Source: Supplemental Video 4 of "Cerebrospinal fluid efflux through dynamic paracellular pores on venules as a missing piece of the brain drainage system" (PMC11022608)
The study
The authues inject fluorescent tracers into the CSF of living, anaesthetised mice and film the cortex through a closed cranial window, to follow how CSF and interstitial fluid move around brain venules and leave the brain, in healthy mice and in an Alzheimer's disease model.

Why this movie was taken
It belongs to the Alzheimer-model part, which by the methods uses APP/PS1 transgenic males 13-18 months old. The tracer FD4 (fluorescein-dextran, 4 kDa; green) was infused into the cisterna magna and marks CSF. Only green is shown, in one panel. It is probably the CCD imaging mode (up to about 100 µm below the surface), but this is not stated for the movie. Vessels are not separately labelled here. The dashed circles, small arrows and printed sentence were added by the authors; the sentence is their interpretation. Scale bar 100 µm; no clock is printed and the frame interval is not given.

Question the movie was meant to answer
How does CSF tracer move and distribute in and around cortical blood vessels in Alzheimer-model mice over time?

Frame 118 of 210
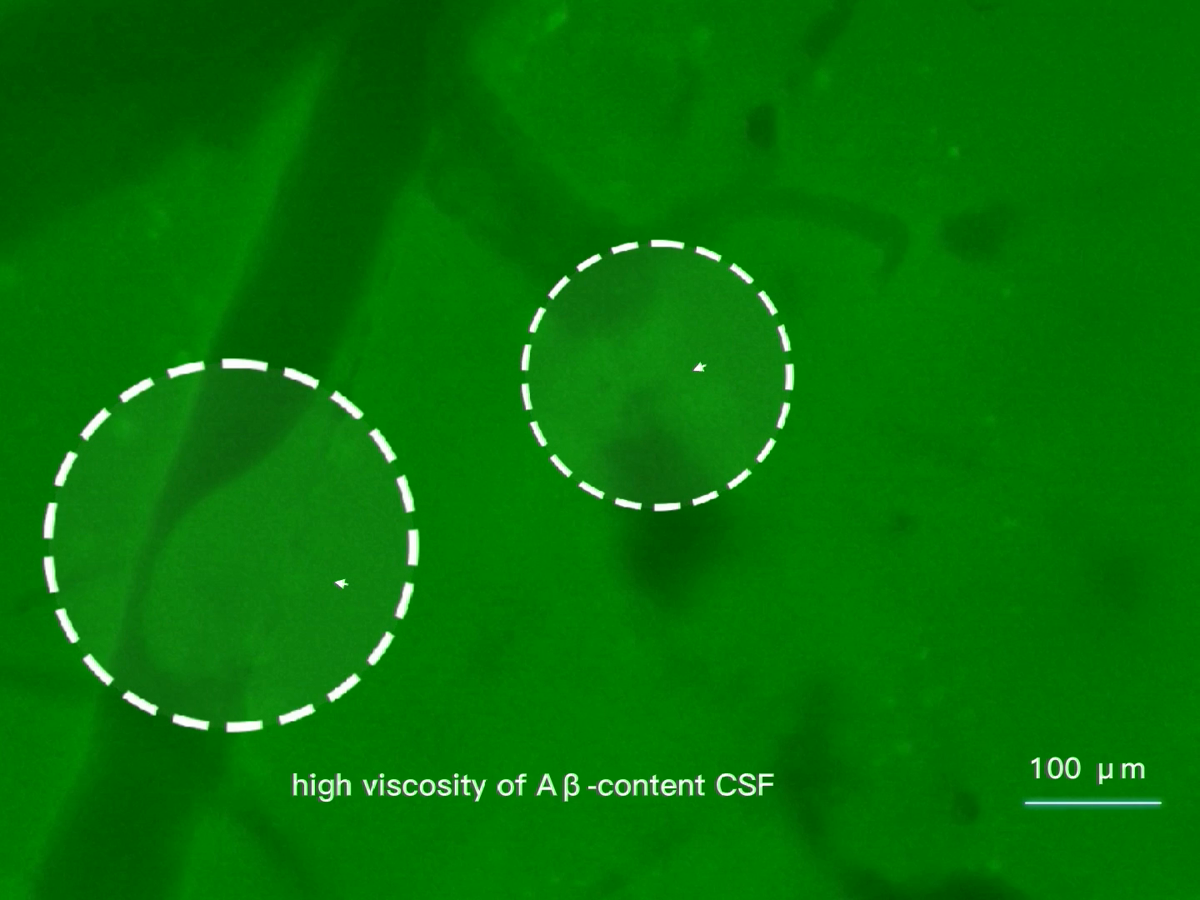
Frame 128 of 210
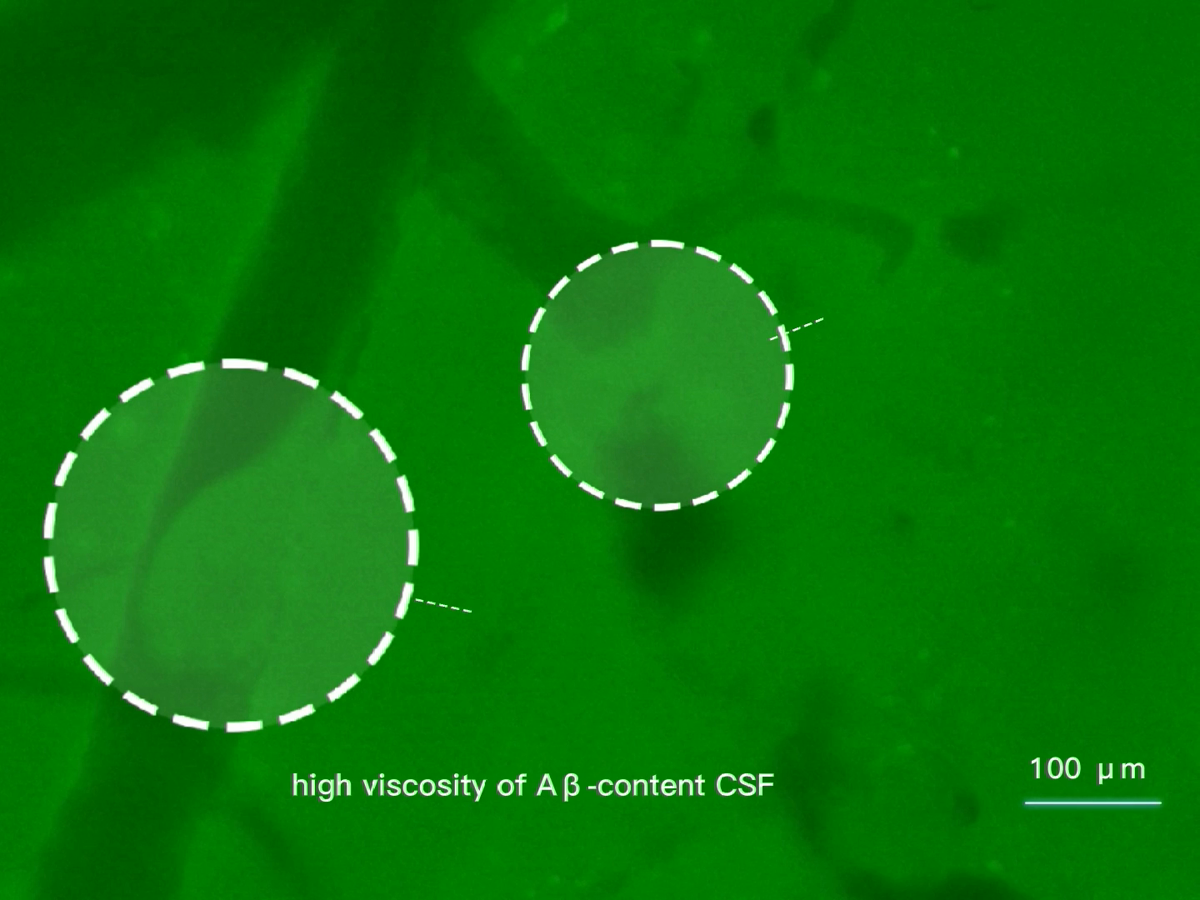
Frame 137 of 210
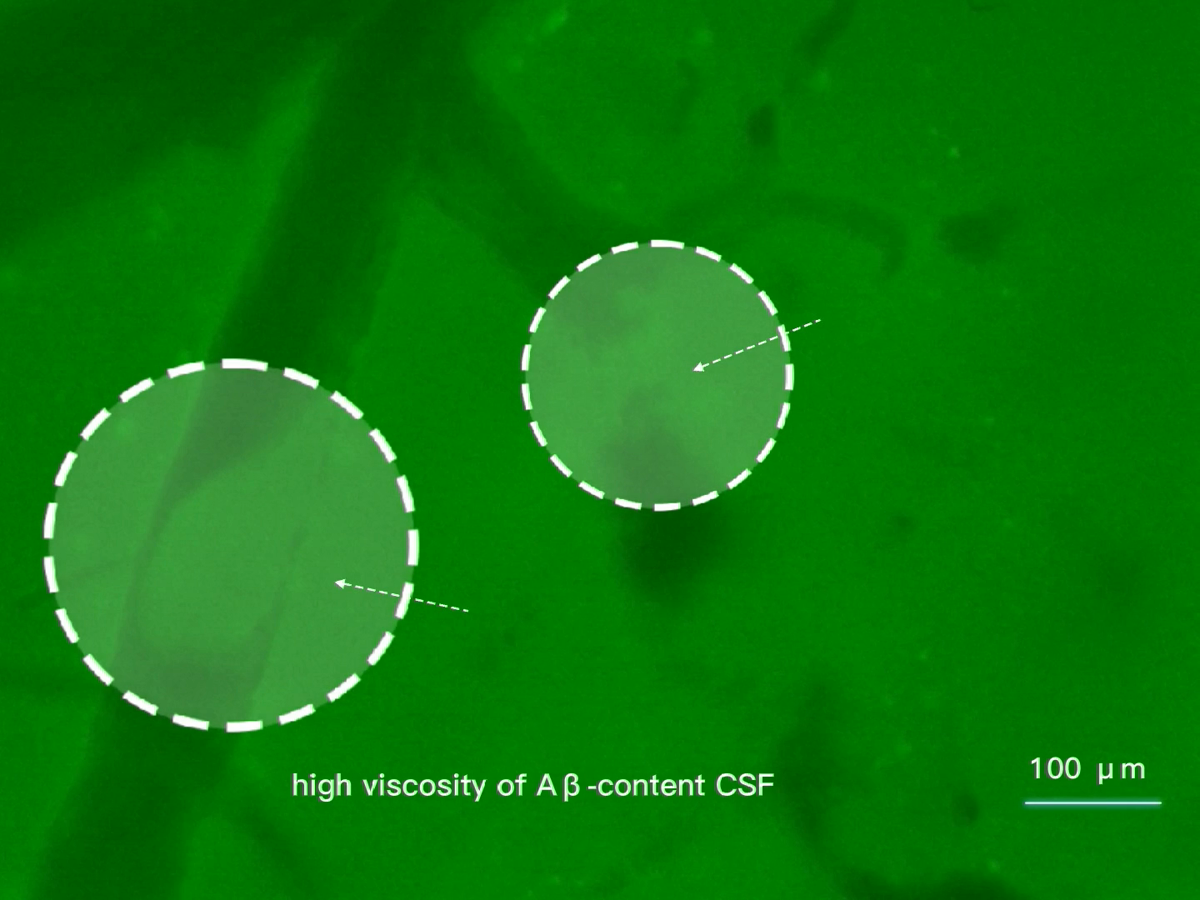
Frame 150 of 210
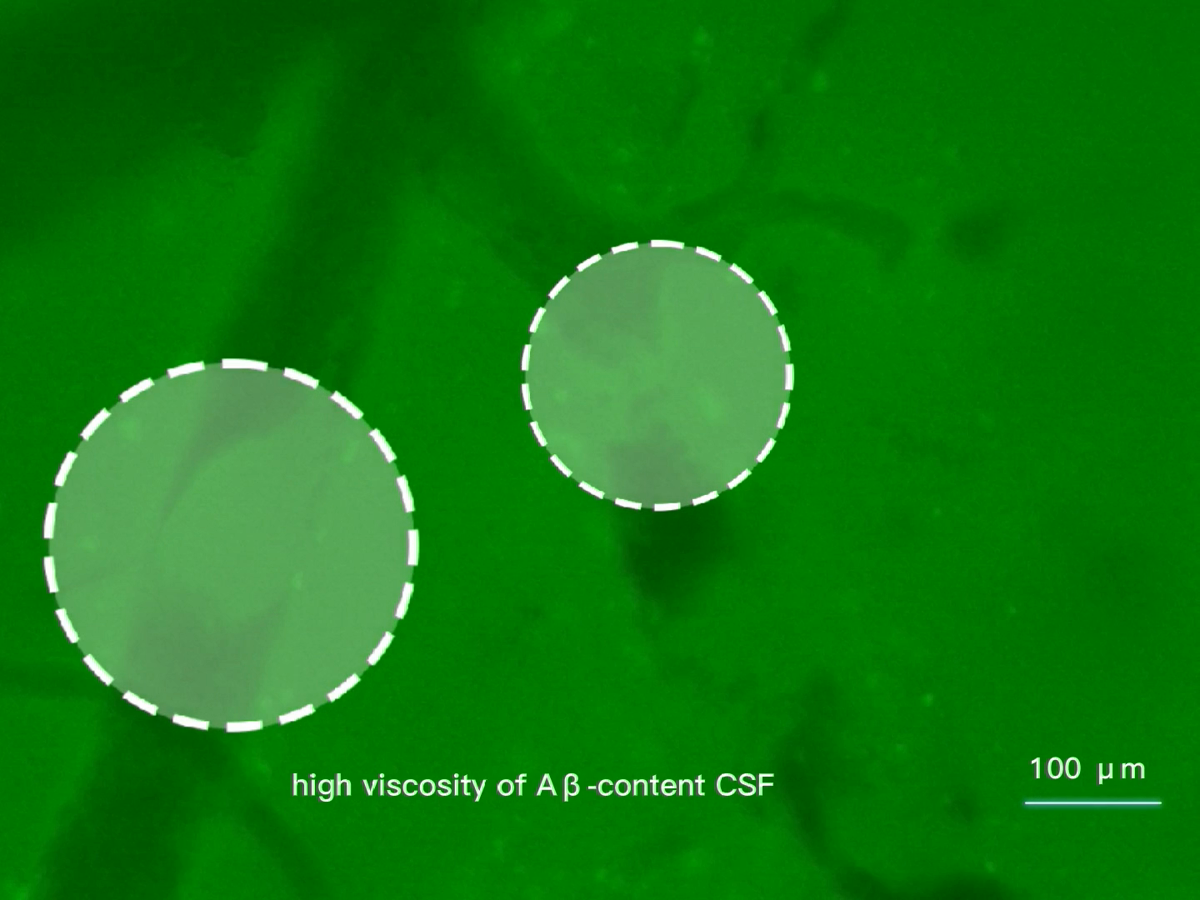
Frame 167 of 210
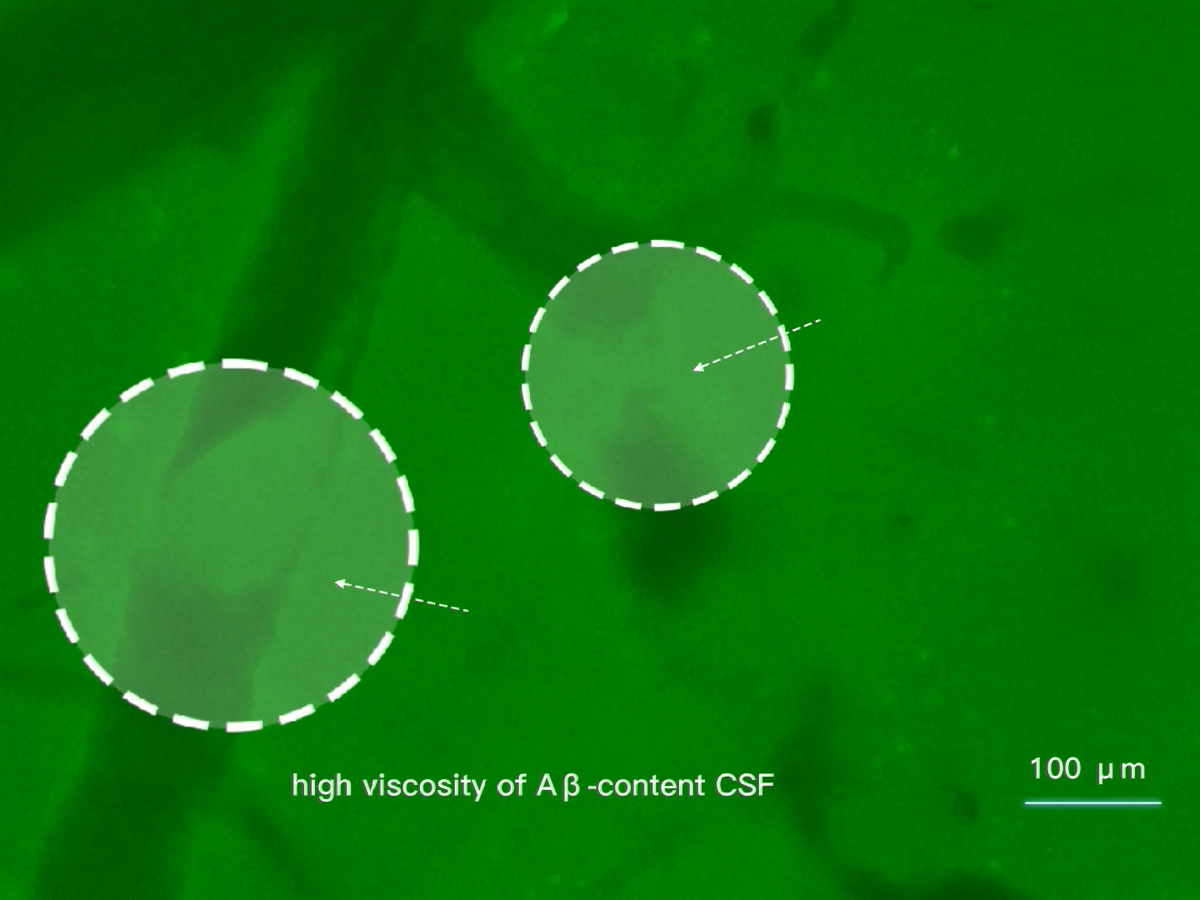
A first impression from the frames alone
A tissue-bright plug between two blood columns stays still, moves along the venule, then stops again. Seen: the pocket hardly moves until about frame 118. It then travels toward the top of the trunk, and most of the travel is over by about frame 174. Its lower end shifts nearly 100 µm and its upper end about 80 µm, while the fixed bright spots and side vessels keep their places. Blood fills the lumen behind it, and the blood ahead is cut back to a slanting edge. The trailing end covers more distance than the leading end, so the body is compressed from behind. Inference: a pressure difference arose across a nearly static venule and overcame something holding the plug, a stick-slip motion. Flowing venous blood should sweep such a body away, so local flow was probably close to stopped, unless the filming was very fast. The background describes tracer moving around and into venules, but not a body moving as one unit.

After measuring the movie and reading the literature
Clear gap in a brain vein slides, stops
In one surface vein of one Alzheimer-model mouse, a clear patch free of dark blood sat almost still, slid about 70 micrometres along the vein once and settled again; why it moved and what it is made of were not tested.

First the limits. This is 1 slide of 1 pocket in 1 movie, and none of the 4 other movies opened shows another. What the pocket contains, whether flow had stopped and what pushed it could not be tested: there is no plasma, platelet or red-cell label and no clock.

The movement itself is real. A pale, rounded patch sits in a vein that looks dark because red cells absorb light. With the pulsing overlay removed, the file holds 59 distinct images. The patch crept a few micrometres until about frame 118, then slid until about frame 175. Its rear edge travelled 99-102 µm and its front 62-84 µm, against jitter of 2-3 µm and tissue drift of at most 2.4 µm. Its centre moved 68 µm and then held, although part of the front still crept. Brief focus disturbances overlap the slide, but an earlier one, near frames 58-65, did not move the patch.

Two details need correcting. Until about frame 143 a thin thread of blood passed along one wall, so this was not at first a full plug. The patch shortened by about 15-20% but also changed shape, so compression from behind is only one reading.

The patch's brightness matches tissue, without tracer excess, as any region lacking red cells would. In Video 5 several veins are broken into dark columns and clear gaps; in Video 6, the same field, the main vein is continuous, though one branch still looks broken. Brief gaps also appear at one side-branch mouth in a healthy mouse (Video 3), so gaps as such are not confined to the Alzheimer model. Against my reading, the measured Video 5 gap did not slide, the patch's front is smooth for a mixable fluid, and the second circled site moved on only 1 of 3 lines. I put a red-cell-free fluid segment at about 50% and a soft white clot at 30%.

Near-stopped flow is plausible but unmeasured. Stick-slip is not established, since a plain change of pressure gives the same trace. Nor does the movie show high CSF viscosity, as the caption says.

The paper uses this movie for that claim and shows retention in another field in Figure 4F, without describing the slide. Pale thrombi moving in disturbed retinal veins (PMC11417017) are the nearest independent case; red-cell clumps oscillating in stagnant vessels are long known (PMC5611327). What remains new is one measured event of a familiar kind. A plasma dye, a platelet label and recorded frame times would decide it.

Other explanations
1. Soft white thrombus or platelet-fibrin body, 30%. For: smooth rounded front, long stillness then one move, acute craniotomy; brightness needs only lack of haemoglobin. Against: it changes shape readily and has a scalloped tail. Untested: platelet label.
2. Tracer-rich viscous CSF entering through the wall (the authors' caption), 10%. For: the authors' FD4 context, Figure 4F, a late bright rim at the front. Against: no brightness excess over tissue in the body, steady area before frame 118 (14.3-14.8 thousand µm²), no inlet seen. Viscosity is untested.
3. Gas or lipid bubble, or an object outside the vein pressing on or hiding it, 7%. For: smooth outline, initial blood thread on one side. Against: dark contents fill the space it leaves, vein outline stays, no optical ring. Depth was not resolved.
4. Focus change, tissue shift or splice, 3%. Against: drift at most 2.4 µm; a focus/motion disturbance near frames 58-65 did not move the pocket; travel is spread over about 15 source images. For: further such disturbances do fall within the slide (about frames 150-176), including its fastest step.
Stick-slip is not established: 1 event, no force, flow or clock; a changing driving pressure gives the same trace. Texture correlation found no usable red-cell flow but had no positive control, so it does not show stasis.

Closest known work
Nearest overall: PMC11022608 (source, opened). Same: tissue-bright bodies retained in veins with disrupted flow, later flushed. Differs: read as viscous CSF; this slide not described.
Nearest independent: PMC11417017 (opened, passages). In two human retinas, white thrombi (in one patient as wide as the vein) moved along a vein in 2-3 s episodes while surgeons pulled it, with interrupted flow and segmental whitening. Same: pale bodies moving intermittently in a disturbed vein. Differs: retina, traction, brief rapid moves.
PMC5611327 (opened, passages; 1844): red-cell clumps oscillate within vessels at the start of stagnation and as circulation returns. Differs: inflamed tissue, no clear pocket in the passages read.
PMC5243077 (1913): search opening only, a lead.
Left as new: one measured slide, in one mouse cortical vein, with the two edge paths and a bypassing blood thread.

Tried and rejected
Drift, focus and splice as causes: judged unlikely, though disturbances near frames 150-176 overlap the slide. Overlay pulsing: removed. Tracer enrichment: not found in the body. Full-lumen plug from the start: rejected. Red-cell texture tracking: uninformative, no positive control. Movement at the second site: 1 of 3 lines. Gap sliding in Video 5: not found at the left-branch gap. Speed in µm/s: not given, no clock. Searches for plasma gaps, cattle-trucking and venous stasis gave no closer match.

